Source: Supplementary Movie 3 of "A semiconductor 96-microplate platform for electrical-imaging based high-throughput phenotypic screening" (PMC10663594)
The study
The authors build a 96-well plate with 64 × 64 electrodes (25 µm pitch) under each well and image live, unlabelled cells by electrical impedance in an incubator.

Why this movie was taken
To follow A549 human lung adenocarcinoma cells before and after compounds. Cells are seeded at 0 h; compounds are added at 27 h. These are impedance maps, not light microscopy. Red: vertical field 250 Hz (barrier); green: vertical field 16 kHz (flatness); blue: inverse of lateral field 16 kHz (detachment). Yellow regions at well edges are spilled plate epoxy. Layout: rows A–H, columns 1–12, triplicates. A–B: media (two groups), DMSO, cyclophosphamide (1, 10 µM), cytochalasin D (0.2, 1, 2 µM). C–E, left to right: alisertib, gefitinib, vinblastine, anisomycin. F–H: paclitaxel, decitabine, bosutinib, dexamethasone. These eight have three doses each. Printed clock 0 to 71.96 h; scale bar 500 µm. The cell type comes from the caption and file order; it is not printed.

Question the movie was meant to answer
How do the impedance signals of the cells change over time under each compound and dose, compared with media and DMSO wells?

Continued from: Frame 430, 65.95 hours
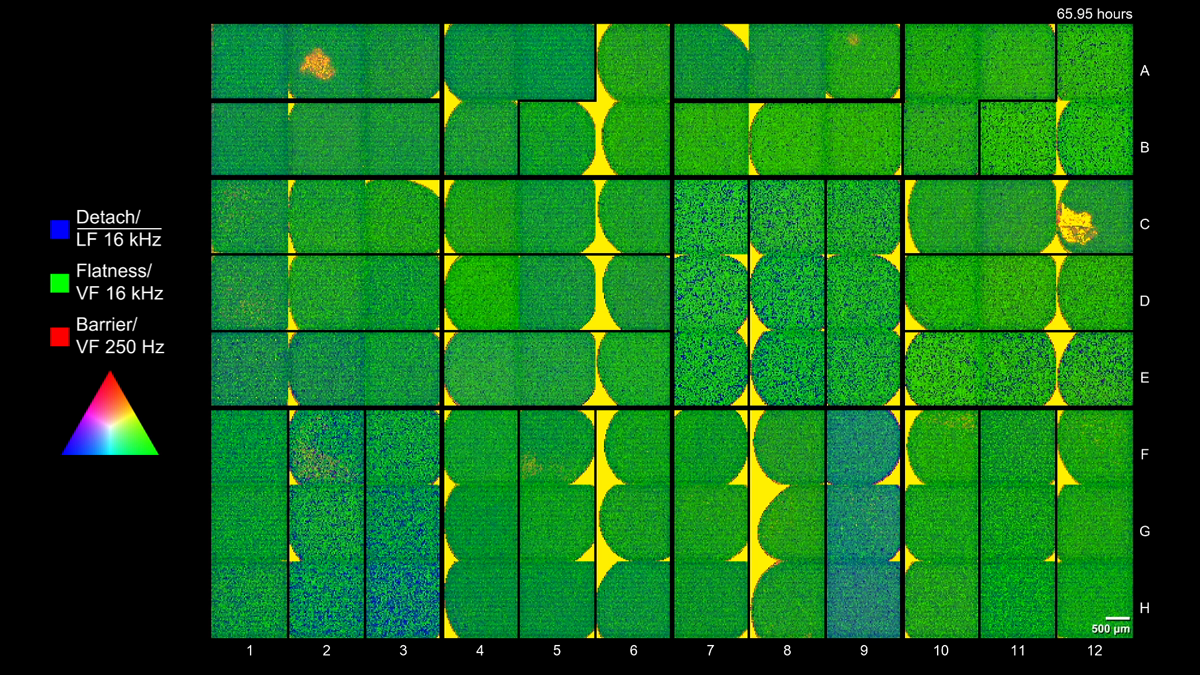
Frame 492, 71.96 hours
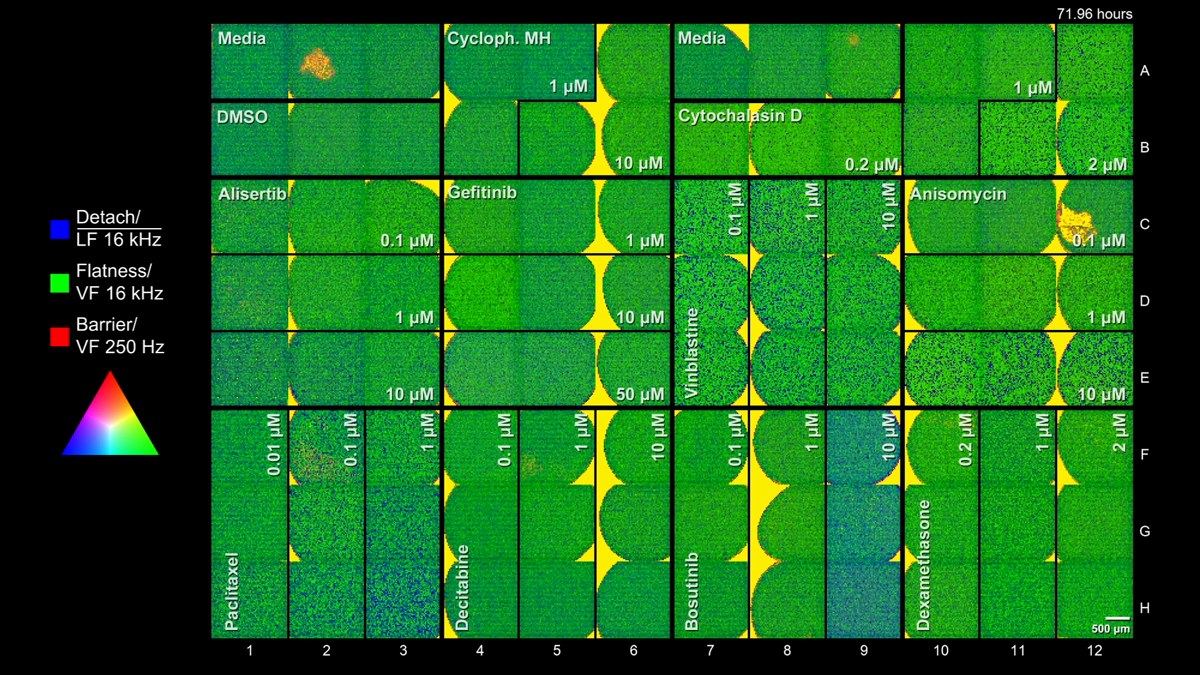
A549 cells end the test with most survivors still holding the surface, but by different routes. Paclitaxel-treated cells continue to regain contact, with gaps shrinking in G2, H2 and G3, while H3 stays most open, as expected if slipped cells respread slowly. Vinblastine wells stop losing coverage and their gaps ease slightly, so actin alone probably supports some respreading.

Anisomycin-treated cells at 10 µM (E10–E12) keep opening gaps, while 0.1 and 1 µM layers remain intact and 1 µM is flatter than media. Survival proteins may have crossed a threshold, or ribotoxic stress may add to the translation block. Bosutinib at 10 µM stays diffusely detached. The labels confirm the cytochalasin D doses: every dose now averages flatter than media, and 2 µM keeps a coarse texture. Barrier falls in media and DMSO but holds or rises with cytochalasin D and with 1 and 10 µM anisomycin, so those cells probably keep closer contact.

Dexamethasone also leaves all nine wells flatter than controls, at 0.2 µM as much as at 2 µM. In other work it arrests A549 growth and enlarges lung adenocarcinoma cells rich in its receptor (PMC6207728). Cyclophosphamide and decitabine show no collapse, only late, uneven flatness gains. Cyclophosphamide normally needs liver-type P450 activation and decitabine DNA replication, so weak effects are plausible. The clock then holds at 71.96 h.

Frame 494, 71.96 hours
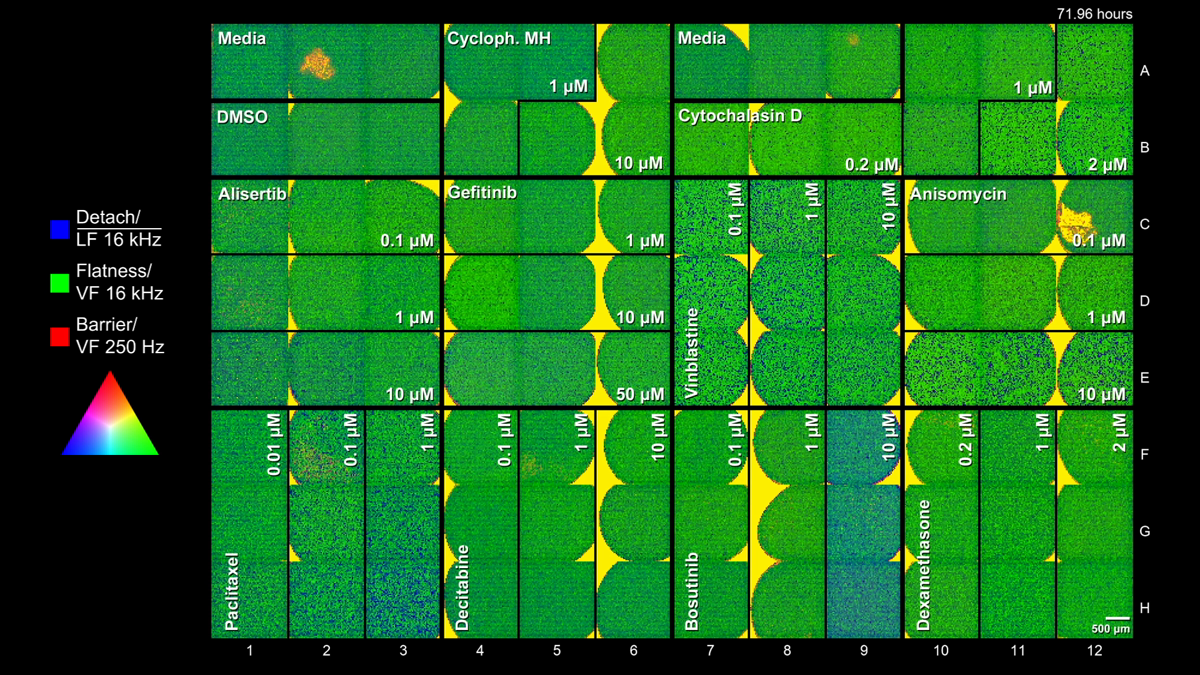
The A549 cells show no further response here, because the clock stays at 71.96 h and every well matches the previous frame. The repeated map says nothing about whether the layers have stabilised.

The held endpoint does separate two kinds of damage. Cells in 0.1 and 1 µM paclitaxel, vinblastine, 10 µM anisomycin and 2 µM cytochalasin D leave sharp detached electrodes beside well-covered ones, so some cells have probably rounded or left while their neighbours still hold on. Cells in 10 µM bosutinib instead give a more even shift toward detachment across each well, as expected if Src-family inhibition weakens adhesion or spreading in most cells at once, although general thinning of the layer would look similar. The labels also confirm that vinblastine's columns rise from 0.1 to 10 µM, so the later gap opening at 10 µM really did run against dose.

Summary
A549 cells hold a surface through integrin adhesions, actin-driven spreading and microtubule-dependent division, and their membranes impede current as they cover the electrodes. Contacts appeared plate-wide at 1.22 h and multiplied by 2.22 h; by about 6 h coverage was nearly complete, probably through flattening, although most wells also made one abrupt whole-well step that is unlikely to be cellular. Flatness dipped near 9–10 h, recovered by 15–19 h and evened out by 26.99 h, while barrier stayed low, so coverage never became strong sealing.

After treatment, responses followed the support attacked. A shared step at compound addition came first. Within 30 minutes, cells in 2 µM cytochalasin D and 10 µM bosutinib fell below their own start, consistent with loss of actin and kinase-dependent adhesion. By 28.69 h vinblastine had raised flatness at all doses. Paclitaxel-treated layers opened gaps from about 33 h, as expected if cells reach mitosis one by one, peaked near 47 h at 0.01 µM, 54 h at 0.1 µM and mostly 56–58 h at 1 µM, and largely recovered except in H3. Vinblastine-treated layers followed from about 49 h; 10 µM anisomycin opened small gaps gradually from the mid-40s. Dexamethasone slowly flattened the layer at every dose. Cytochalasin D cells came to exceed controls in flatness; bosutinib cells did not recover.

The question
The movie answers this partly. Media and DMSO wells showed a brief step at compound addition but no lasting gap opening. The 28.69 h frame shows the fast responses: detachment with 2 µM cytochalasin D and 10 µM bosutinib, weaker detachment with 10 µM alisertib and 50 µM gefitinib, and raised flatness with vinblastine and 1 µM cytochalasin D. Gefitinib's effect faded by about 33 h; alisertib's peaked near 45 h and then eased. The 71.96 h frame shows the late ones: gaps with 0.1 and 1 µM paclitaxel, vinblastine (mildest at 10 µM) and 10 µM anisomycin, and extra flatness with dexamethasone, cytochalasin D and 1 µM anisomycin. Cyclophosphamide and decitabine showed no collapse. Barrier stayed weak, and well differences in it predate the cells, but against each well's own start it fell in controls and held with cytochalasin D and 1 and 10 µM anisomycin. Local patches, handling and well drift limit subtle comparisons. Mechanism and viability cannot be read directly.

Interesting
1. Vinblastine cells gained flatness within about two hours, then opened gaps, whereas paclitaxel cells lacked the early gain. Microtubule loss may release GEF-H1 and activate RhoA, but taxanes do this too in other cells (PMC13751295, PMC13559774), so loss of the microtubules themselves may matter as well. The pattern is strong, the mechanism uncertain. Test with ROCK inhibition, GEF-H1 knockdown and nocodazole washout in both drugs.

2. Gaps opened later and more mildly in 10 µM vinblastine than in 0.1 or 1 µM, against dose. High doses may block cell-cycle entry or form tubulin paracrystals, so fewer cells round in mitosis. Confidence is moderate for the pattern, low for the cause, because well position also matters. Test with finer dosing, randomised well positions, phospho-histone H3 and tubulin staining.

3. Paclitaxel gaps lasted longer at higher dose before closing. A549 cells mostly slip out of paclitaxel arrest in other work (PMC9520339), so respreading after slippage is likely. Recovery is fairly certain, its cause is not. Test with live chromatin imaging and DNA content.

4. Dexamethasone flattened all nine wells from about 41 h without dose dependence, as expected of a saturated receptor, and MDA-MB-231 cells on the same platform also flattened at all three doses. It arrests A549 growth in other work (PMC6207728). Confidence is moderate, since neighbouring wells drift. Test with a receptor antagonist, lower doses and cell-area imaging.

